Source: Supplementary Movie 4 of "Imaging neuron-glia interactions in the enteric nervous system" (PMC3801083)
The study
A technical report on live calcium imaging of the enteric nervous system, the network of neurons and glia in the gut wall. The authors test ways to tell signals of neurons from those of the glial cells lying close to them, in cultures and in intact tissue from animals and humans.

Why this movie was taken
It tries a genetically encoded calcium sensor in place of a loaded dye. It shows a patch of cultured myenteric neurons and glia from a Wnt1-Cre;R26R-GCaMP3 mouse, in which neural crest derivatives, so both cell types, express GCaMP3 (gray scale, brighter when calcium rises). No separate marker distinguishes the two in the movie. During the recording the culture is stimulated with 75 mM K+ for 5 s, a depolarizing stimulus. Single panel, 81 frames; the frame interval and the frame at which K+ is applied are not stated, and no clock is printed. Scale bar 50 µm.

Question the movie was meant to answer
Does GCaMP3 fluorescence change around the high K+ stimulus, and if so in which cells, when, and with what time course?

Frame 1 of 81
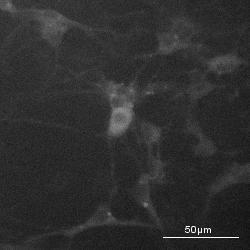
The culture is a small piece of enteric nervous system rebuilt in a dish: myenteric neurons and the glia that normally wrap and monitor them. Both descend from neural crest, so both carry GCaMP3, and brightness alone cannot say which cell is which. In neurons, high K+ collapses the K+ gradient, depolarizes the membrane and opens voltage-gated calcium channels, so cytosolic calcium should climb quickly and then be pumped back out. Enteric glia are known from other work to answer transmitters such as ATP by releasing stored calcium (PMC4639702), and they probably have less voltage-gated entry, so a glial rise would be expected later, through neuronal release. The 5 s pulse therefore tests whether timing can separate the two.

For now the network appears to be at rest, with most cells dim. The central compact cell, roughly 15 by 20 µm, is the brightest, and its sensor fills the cytoplasm around a darker nucleus, as expected for GCaMP3, which is largely kept out of nuclei. Its rounded soma suggests a neuron, while the flatter, angular cells with tapering processes around it are probably glia. Its brightness could mean more sensor, a thicker soma or higher resting calcium; a single frame cannot separate these.

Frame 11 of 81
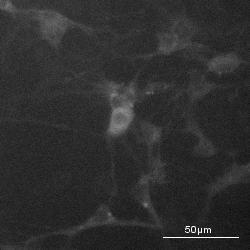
The network stays at rest: no soma or process shows a GCaMP3 change beyond the flicker between neighbouring frames, so cytosolic calcium is probably being held level, with pumps and exchangers balancing a small leak. High K+ has either not reached these cells or not yet raised calcium enough for the sensor to report it. There is also no sign of spontaneous calcium transients or a wave spreading between the cells, which gives a quiet baseline against which a later rise can be judged.

The steadiness also narrows the reading of the bright central cell. It was probably not caught in the middle of a brief transient, which would likely have faded if these frames span seconds; more sensor, a thicker soma or a sustained higher resting calcium all remain possible. The small bright spots in the dimmer cell touching it persist too, so they are more likely accumulated sensor or autofluorescent organelles than local calcium release.

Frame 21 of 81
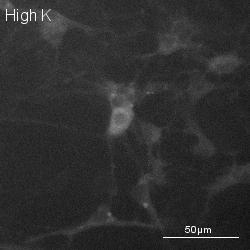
The culture is now marked as receiving high K+, but no cell has answered yet. The label is absent at frame 19 and present at frame 21, and GCaMP3 in the central rounded cell, the cell touching it and the angular cells around them stays within the flicker of the preceding frames. Calcium therefore appears still to be at its resting level in both presumed neurons and presumed glia.

Once K+ actually rises at a neuron's membrane, depolarization and calcium channel opening should take only milliseconds, and GCaMP3 typically follows within a fraction of a second. A lag here would more probably reflect the solution still washing over the cells, or the label marking a valve switch, than slow cell physiology. The silence cannot yet be read as unresponsiveness. It does fix the end of the baseline: a rise from here on can be attributed to the stimulus with some confidence, because no cell was drifting upward beforehand.

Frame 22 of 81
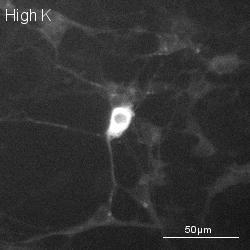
The central rounded cell has answered high K+ with an abrupt calcium rise, going from baseline to display saturation in much of its cytoplasm within one frame. Together with its soma shape and long thin processes, this strongly supports a neuron: depolarization probably opened voltage-gated calcium channels across its membrane, perhaps with added release from internal stores. The sensor evidently had ample headroom at rest, so this neuron's calcium was far from saturating it. The nuclear area nearly doubles in brightness but stays below the clipped cytoplasm, consistent with GCaMP3 being largely excluded from it or with calcium not yet having reached it fully.

Fine neurites brighten in the same frame, including one running about 50 µm from the soma to the flat triangular cell below, and fibres reaching it from the side and above. Further thin fibres crossing the field away from this soma, one carrying a bright swelling like a varicosity, rise just as abruptly, so some are probably axons of neurons outside the field that K+ depolarized directly. The cell touching the neuron and the surrounding presumed glia show no comparable somatic rise, so K+ has not raised calcium uniformly.

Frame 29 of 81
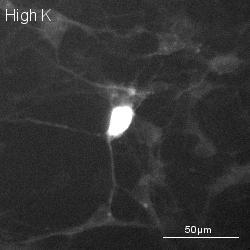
A second, delayed calcium response has now begun beside the neuron, not yet in a cell body but in a process. A thin strip along the far margin of the touching cell and a bright spot on it brighten abruptly at frame 29, about seven frames after the neuron, and the strip tapers toward the dim slender cell next to it. The body of the touching cell has hardly changed, so this is probably a process of the slender cell, or a neurite, crossing its margin. The lag is what a glial response to ATP or another transmitter released by depolarized neurons or axons would look like. A fibre reaching the same spot had already brightened together with the neuron, so an active axon may lie close to where the response starts, though this is a guess. The presumed glia farther away show no clear somatic rise.

The neuron was still climbing at frame 22: by frame 23 its whole soma, nucleus included, is saturated, and it stays so. Calcium probably spread into the nucleus onto a little sensor there, though out-of-focus light from the cytoplasm may fill it too. The plateau suggests influx outpaces clearance, but clipping hides the true peak and any early decline.

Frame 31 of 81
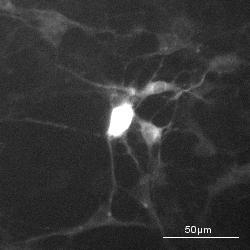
Calcium is now rising in the neuron's small neighbours, probably glia, one after another. The slender cell brightens throughout its soma at frame 30, one frame after its process. In the angular cell on the neuron's other flank, the edge nearest the neuron leads at frame 30, and the soma follows at frame 31. A slanting process emerging from under the neuron's lower pole also brightens at frames 30 to 31; it stayed dim when the neuron fired, so it probably belongs to one of these late-responding cells rather than to the neuron. The touching cell is only beginning to brighten, along its border with the neuron.

A delay of eight to nine frames after the neuron, led by processes, fits transmitter such as ATP acting on glial receptors and releasing stored calcium. If the label, shown for ten frames and gone by frame 31, spans the 5 s pulse, frames are about 0.5 s apart and the lag is about 4 s. In other work, submucosal glia answered a P2Y1 agonist after about 3 s (PMC5403822) and glia in intact colon trailed neurons by 1 to 3 s (PMC4639702), so the delay is plausible. Direct K+ effects, or late-responding small neurons, remain possible. Cells farther away stay near baseline, suggesting local signalling or differing sensitivity. The neuron remains saturated, so its recovery cannot be read yet.

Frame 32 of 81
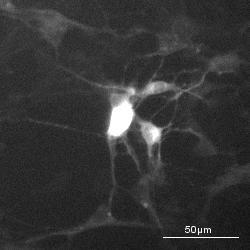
Calcium is still climbing in the angular cell, while the slender cell has levelled off, so the presumed glia follow separate time courses rather than one shared rise. In the angular cell the soma half away from the neuron is now close to saturation, and the two processes below it have brightened along their length. The rise that began on the neuron-facing side has therefore filled the cell and moved outward, probably through stored calcium release spreading by diffusion and regeneration. The brighter far half may simply be thicker or richer in stores.

The cell touching the neuron now joins: its body brightens sharply within this one frame. The neuron had been saturated with a steady outline for about eight frames before these neighbours rose, so glare is an unlikely cause and this is probably a true, later calcium rise. A second strand appears along the upper part of the neuron's long neurite at the same moment, perhaps a process of the touching cell running with it. A fibre linking the angular cell's side to a flat cell farther out is clearer, but that flat cell's soma barely changes; this is not yet evidence of a wave passing between cells. The neuron shows no visible recovery.

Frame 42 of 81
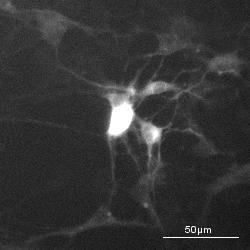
The response has spread outward to weaker, more distant presumed glia and then settled into a slow plateau. The touching cell peaks at frame 34 and has already lost about a quarter of its rise by frame 42. A flat cell below the angular cell, where that cell's processes end, brightens from frames 32 to 35. A further cell at the far end of the slender cell's branches, some 45 µm from it, climbs from about frame 32, reaches half its rise near 34 or 35 and peaks around 38. The flat cell on the angular cell's side fibre stays near baseline. The order runs from cells beside the neuron to cells beyond them, as if the signal passed from glia to glia; calcium waves between cultured enteric glia are known from other work (reviewed in PMC12478476). If it came from the slender cell, it covered that distance in about 2 s at the estimated 0.5 s per frame. Transmitter spreading outward, or released by other active axons, could give the same order.

The angular and slender cells hold most of their calcium and are only slightly dimmer by frame 42, suggesting continued release or entry nearly balanced by pumping. The neuron's soma stays clipped, yet its long neurites fade, and so do the other fibres that rose with it. Thin processes have much pumping membrane per volume, so they probably clear calcium first.

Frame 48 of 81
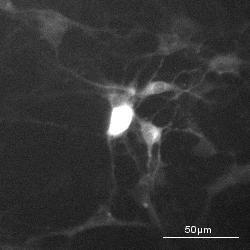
Clearance is now spreading through the glia-like neighbours, with the touching cell leading among those beside the neuron. That cell joined late, yet its fall, begun soon after its peak, steepens between frames 42 and 48 and more than half of its rise is gone, so its response was smaller and shorter than those of the angular and slender cells. The angular cell has lost about a quarter of its rise and the slender cell little more than a tenth. This probably reflects weaker stored calcium release or stronger pumping in the touching cell. Its decline beside a still-clipped neuron also supports a real calcium response rather than glare. The distant cell at the end of the slender cell's branches is fading on a similar schedule, so the late, weak responders are also brief ones.

In the slender and angular cells, the soma centre looks a little darker than its rim, as if the mostly sensor-free nucleus is re-emerging while cytosolic calcium falls. The fibre from the angular cell to the outlying flat cell and the neuron's long neurites keep fading, consistent with thin processes clearing first. The neuron's soma remains saturated, so its calcium is still high or clearing slowly, but any fall above the clipping level is hidden. No new cell has been recruited.

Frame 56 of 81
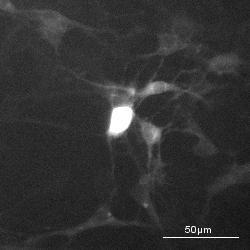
The angular cell has now moved from plateau into clear calcium clearance. Its brightest half, near saturation earlier, falls to mid-gray in steady steps between frames 48 and 56, and its two lower processes dim with it. The slender cell dims less, while the touching cell and the distant cell at the end of the slender cell's branches are now nearly back to rest, so these probable glia recover at their own pace. If frames are about 0.5 s apart, as the label's duration suggested, the angular cell's decline takes several seconds. That is slower than GCaMP3's own unbinding, which takes well under a second in other work (PMC4630588), and it more likely reflects calcium pumping outpacing a waning release or entry.

The neuron may be starting to recover too: its clipped area has shrunk along the border with the touching cell and is now about a tenth smaller than when the neuron first saturated, before its neighbours added their own light. Most of its soma is still saturated, so calcium there remains well above rest. Its long neurite is almost back to its resting level. The slanting process below it has nearly vanished as well, but that process rose and fell with the late-responding neighbours, so its fading is probably part of their recovery rather than the neuron's.

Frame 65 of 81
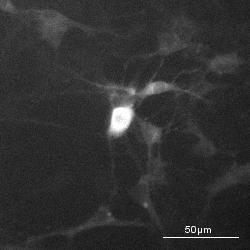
The neuron's recovery from the K+ load can now be seen. Its sensor signal stays clipped until about frame 61, a faint dip appears over the nucleus at frames 62 to 63, and by frame 65 a gray nuclear area is obvious and the soma's lower end has softened. The nucleus probably drops below clipping first because it holds less sensor, so this need not mean that nuclear calcium fell first. At the estimated 0.5 s per frame, the neuron was clipped for about 20 s, far longer than the pulse. Channels should close once K+ washes away, so slow extrusion, or mitochondria taking up calcium and releasing it again, may prolong the signal; lingering K+ is another possibility.

The angular cell keeps dimming and is now only modestly above its surroundings, while the slender cell changes little. These probable glia therefore differ in clearance, or in how long release or entry persists, even though they rose almost together.

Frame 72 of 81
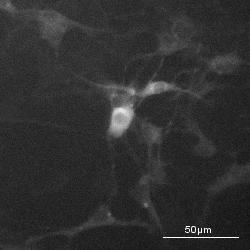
The neuron is now clearing its calcium in a fall that can be followed directly. Its soma comes off clipping and dims smoothly between frames 65 and 72, leaving a brighter cytoplasmic ring around a gray nucleus. Pumps and exchangers are probably now outpacing any remaining influx or mitochondrial release. It is still well above rest, and clipping hides when the fall really began.

The nucleus is now only modestly darker than the cytoplasm. When it fades through the same brightness it had at frame 22, near frame 69, most of the cytoplasm around it has already dropped below clipping, whereas at frame 22 much of that cytoplasm was saturated. Light from the cytoplasm alone should have filled the nucleus similarly both times, so calcium probably entered the nucleus after the cytoplasm and is leaving with it. The darkness at frame 22 may therefore reflect this lag as well as sensor exclusion, though a widefield image cannot fully separate nuclear sensor from cytoplasm above and below it.

The angular cell has dimmed almost into its surroundings. The slender cell, its nucleus now a distinct darker disc, falls only slightly, so its calcium probably stays raised longest among the presumed glia.

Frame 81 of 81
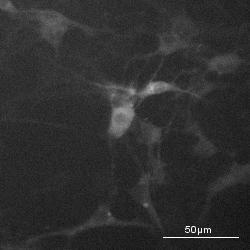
The neuron has now cleared most of its visible calcium load. Its soma falls from a bright cytoplasmic ring to nearly even mid-gray, slightly above its resting level, losing most between frames 72 and 77 and less afterwards. A slowing fall is what pumps and exchangers would produce as the calcium available to them drops, although GCaMP3's nonlinear response also shapes the curve. The nuclear area is still somewhat brighter than at rest, so its contrast with the cytoplasm has not fully returned.

The slender cell barely dims, keeps about three quarters of its rise and now exceeds the neuron, which was the brightest cell at rest. Its calcium is therefore probably still raised, perhaps by continued release or store-operated entry, while the angular cell is almost back among its dim surroundings. In other work glial activity in the intact colon also outlasted that of neurons (PMC4639702), but here only one neighbour does so.

The movie thus shows an abrupt neuronal response followed by delayed, unequal responses in nearby cells. That order supports neuron-to-glia signalling, but without a glial marker or transmitter blockade it cannot prove it, and full recovery is not recorded.

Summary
Myenteric neurons and glia hold cytosolic calcium low at rest, and GCaMP3 reports when entry or release outruns clearance. Through frames 1–21 no cell changed visibly. High K+ was labelled from frame 21, and at frame 22 the compact central cell, probably a neuron, rose abruptly along with fine neurites and fibres crossing the field, as expected if depolarization opened voltage-gated calcium channels. Its soma was saturated, nucleus included, from frame 23 to about 61.

Small neighbours, probably glia, followed after seven to ten frames: a process of the slender cell at frame 29, its soma at 30, the angular cell at 30–31 and the touching cell, more weakly, at 31–34. Two cells beyond them then rose faintly, one below the angular cell (32–35) and one at the end of the slender cell's branches (peak near 38). This delay fits transmitter such as ATP triggering release of stored calcium, perhaps relayed outward between glia.

Clearance differed between cells. Neurites faded while the soma was still saturated. The touching cell faded from about frame 36 and the angular cell mainly after 48, while the neuron dimmed visibly from about 62 and was near its resting brightness by 81. The slender cell stayed raised. The interval is unstated; about 0.5 s is only inferred from the label, which lasts ten frames.

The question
Partly answered. GCaMP3 fluorescence clearly changes after high K+: frames 1–21 are flat, and frame 22 shows the neuron's sharp rise. Frames 29–38 show later rises in three adjoining cells and, weakly, in two farther ones, while the remaining distant somata change little. Frames 36–81 show unequal recovery: the touching and distant cells return by about 60, the angular cell is almost back to baseline at the end, the neuron nearly so, and the slender cell still raised.

Cell identity rests on shape and timing, since no marker separates neurons from glia. The order supports neuron-to-glia signalling but does not prove it. Clipping hides the neuron's peak and early decline, and the exact K+ arrival is unknown.

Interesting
1. The neuron's nucleus stays darker at frame 22, then saturates at 23, and later fades with the cytoplasm; at equal nuclear brightness the cytoplasm is much brighter on the way up than on the way down. Calcium may enter the nucleus with a delay, which could influence transcription. Confidence is moderate, because clipping and out-of-focus light interfere. Confocal imaging with a nuclear-targeted sensor, without clipping, would test it.

2. The slender and angular cells rise almost together but recover very differently, and at frame 81 the slender cell exceeds the neuron, with about three quarters of its rise left. Persistent release, store-operated entry or weaker pumping could explain this, or the slender cell may be a small neuron. Confidence in the difference is high, in its cause low. Post-hoc HuC/D and S100β staining, then store-operated entry blockers, would help.

3. The angular cell's neuron-facing edge leads its soma at frames 30–31, and recruitment then moves outward, reaching the cell at the end of the slender cell's branches about four to five frames after the slender cell. This suggests input near the neuron followed by spread between glia. Confidence is moderate for the order and low for the route, from a single event. Faster imaging with apyrase or P2Y1 blockers, connexin-43 blockers, and tetrodotoxin- and calcium-free controls, could test this.

